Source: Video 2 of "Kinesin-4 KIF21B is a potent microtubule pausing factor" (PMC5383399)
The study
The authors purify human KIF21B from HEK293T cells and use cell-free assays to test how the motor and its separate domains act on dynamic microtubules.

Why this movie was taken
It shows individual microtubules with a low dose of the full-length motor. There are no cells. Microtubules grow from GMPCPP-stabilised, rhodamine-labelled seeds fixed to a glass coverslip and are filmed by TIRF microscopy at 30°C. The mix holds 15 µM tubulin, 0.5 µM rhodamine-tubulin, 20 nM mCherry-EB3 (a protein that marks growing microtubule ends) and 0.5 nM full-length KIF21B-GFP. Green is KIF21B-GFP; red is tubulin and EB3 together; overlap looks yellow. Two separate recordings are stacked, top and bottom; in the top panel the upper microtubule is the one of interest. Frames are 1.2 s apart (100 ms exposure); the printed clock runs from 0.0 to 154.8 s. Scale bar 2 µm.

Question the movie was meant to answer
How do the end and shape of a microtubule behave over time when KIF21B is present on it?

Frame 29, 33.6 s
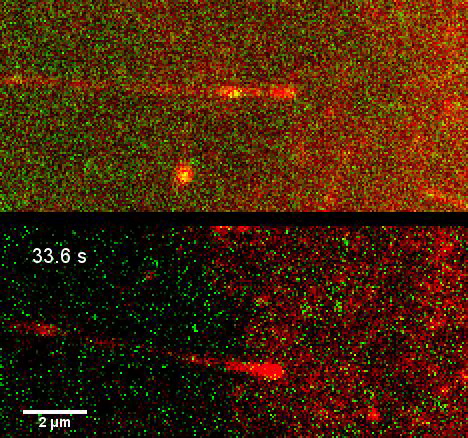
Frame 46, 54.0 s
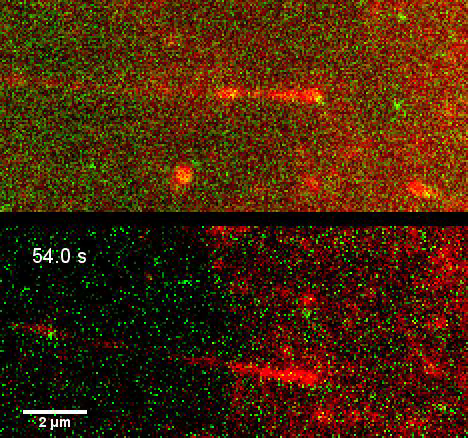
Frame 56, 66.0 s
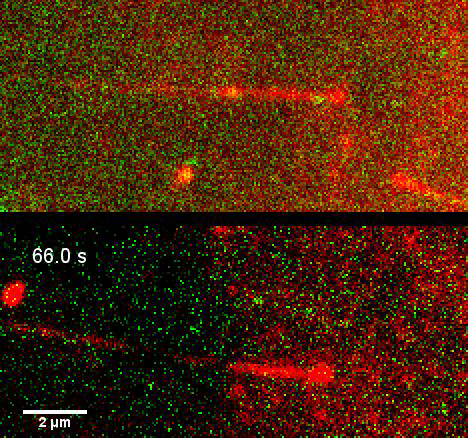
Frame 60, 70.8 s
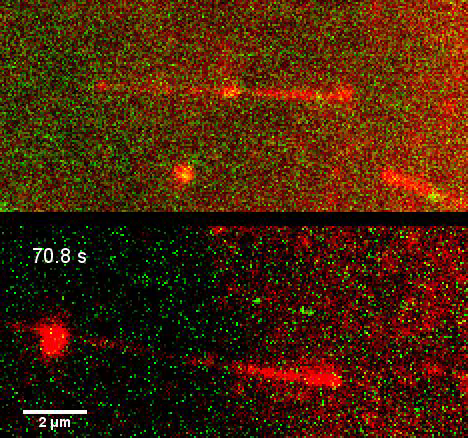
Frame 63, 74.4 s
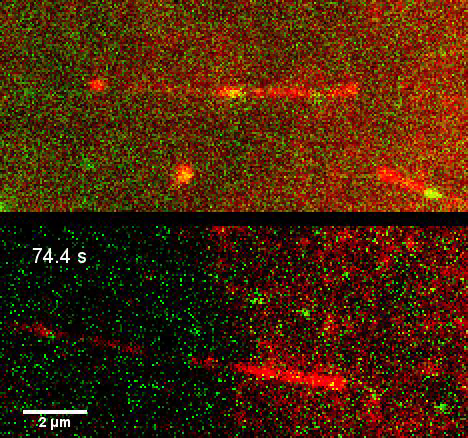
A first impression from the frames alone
Plus-end rescue falls on lattice assembled while KIF21B sat at the tip and growth was slowest. Seen: growth crawled at about 1.2 µm/min with KIF21B at or beside the tip from about 31 to 40 s. Some 80 s later the shrinking end stops at about the same lattice position and regrows, with no motor resolved there. Inference: a motor that slows assembly may leave a lasting mark, such as a defect, repaired lattice or retained GTP-tubulin, that later favours rescue after the motor has gone. This would be an indirect, delayed effect separate from a motor stopping shrinkage by being present. One coincidence on one filament cannot show cause.

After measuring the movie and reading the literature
Rescue on slow-built lattice: probably one coincidence
One shrinking microtubule restarted growth almost exactly where it had earlier grown slowly with the motor KIF21B at its tip, but two other shrinkages over such lattice did not stop, so a lasting mark left by the motor is not supported.

The first reader's coincidence is real, but it is one event, and 2 of 3 measured crossings of comparable lattice gave no rescue. The tests needed to show a lasting mark (many rescues scored against earlier dwell, a separate EB3 channel, a GTP-tubulin or repair marker) cannot be run on these files.

What is seen. The upper filament grew at 3.5 µm/min, slowed to about 1.4 µm/min at 31-40 s, then recovered. A KIF21B spot sat at x=292-295 from 31 to 46 s. After the catastrophe at about 118 s the end shrank to 302, 301 and 292 px and regrew. The sites match within 0-0.25 µm.

Details against the description. Growth was already slowing at 21-29 s, with the resolved motor 0.3-0.6 µm behind the tip; it recovered while the spot remained; the next dwell, near the tip at 47-52 s, went with near-normal growth. A weak green excess lies near 294 px during shrinkage, marginal in the pre-set window (5% of bare-lattice windows as high) though above all nulls in a searched one. Absence of a motor is not established.

Against a mark. A chance match has 9-13% odds within 5 px of the dwell and 16-23% within the slow zone; a match to one of five dwells within 8 px has 63-78% odds. The same filament later shrank through the site, although the first rescue could have altered it. On the bottom filament growth nearly stopped for about 20 s near a bright motor, yet shrinkage passed without stopping (Fig 4B). No red enrichment marked the site. Published mid-lattice rescues fall seedward of the preceding dwell, read by eye and some at 30 µM tubulin. Two misses do not exclude a weak mark.

Inference. Ordinary stochastic rescue is my best reading, but its base rate here was not measured, and two published control kymographs shrink to near the seed. The main rival is a direct effect of a motor: another filament stopped beside KIF21B (possibly a seed edge), and Video 1 stops on motor arrival, which the paper calls a single case.

The source paper does not discuss rescue position; its kymograph of this filament ends at about the rescue, and three further figures opened on re-check add no such analysis. The nearest paper opened shows rescue at earlier growth perturbations with CSPP1 still bound, and cites the same for taxanes. Only the untested idea of a mark acting after the motor leaves would be new.

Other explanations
(a) Direct effect of a motor at the shrinking end (about 20%). FOR: GFP excess at 294; the upper panel's second filament stopped at 43-46 px (33.6-38.4 s) beside GFP at 36-40 px; Video 1 stops as a motor arrives. AGAINST: excess is about a third of a motor's signal, p about 0.05; the paper says motors reaching shrinking ends usually detach and none persistently tracked them; the second filament's green site may be a seed edge (undetermined). 
(b) Lasting mark from slow growth or the motor: defect, repair or GTP-like island (about 10%). FOR: position, 1 of 3 crossings. AGAINST: 2 of 3 crossings; no red enrichment; slowing partly preceded the motor's arrival at the tip. Caveats: the first rescue may have changed the mark before the second crossing; if a mark gave rescue half the time, two misses would occur in 25% of trials, so the misses do not exclude it. 
(c) A lattice feature unrelated to KIF21B that both slows growth and halts shrinkage (about 5%): no structural data. 
(d) Drift or projection artefact: rejected (drift <1 px; straight part on axis).

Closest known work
Nearest opened: PMC9948759: CSPP1 binds slow or perturbed growing ends and its zones later trigger rescue; it describes the same for taxanes (Rai et al. 2020, not opened). Same: perturbed growth, later rescue at that place. Differs: stabiliser stays bound and visible, and sites act repeatedly. PMC3260198 (opened): GXP islands promote rescue; made with GMPCPP, no motor. PMC7817182 (passages opened): KIF21B pausing then catastrophe in T cells; no rescue-site analysis seen. PMC7611741, PMC13229199, PMC7280784 (abstracts only): motor damage and self-repair, GTP islands at spastin damage, CLASP repair. PMC5383399 (source, opened): no rescue-position analysis. Left as new: only the untested idea of a motor-left mark acting after the motor is gone.

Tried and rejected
Drift, duplicate frames and bleed-through: none explains the match. Red enrichment at the site before catastrophe: absent; the same channel does show the regrowing comet, 118-119 against 80-88 for lattice. Repeat rescue on second crossing: absent. Bottom filament: no rescue. Video 1's first dwell (216 px) was behind the tip, so not comparable. Tip fits at about 75-117 s discarded because the end curls off axis; the single fit of 288 at 151.2 s was unstable (319 by threshold). Not possible here: many-event test with randomised positions; separate EB3 channel; GTP-tubulin marker.

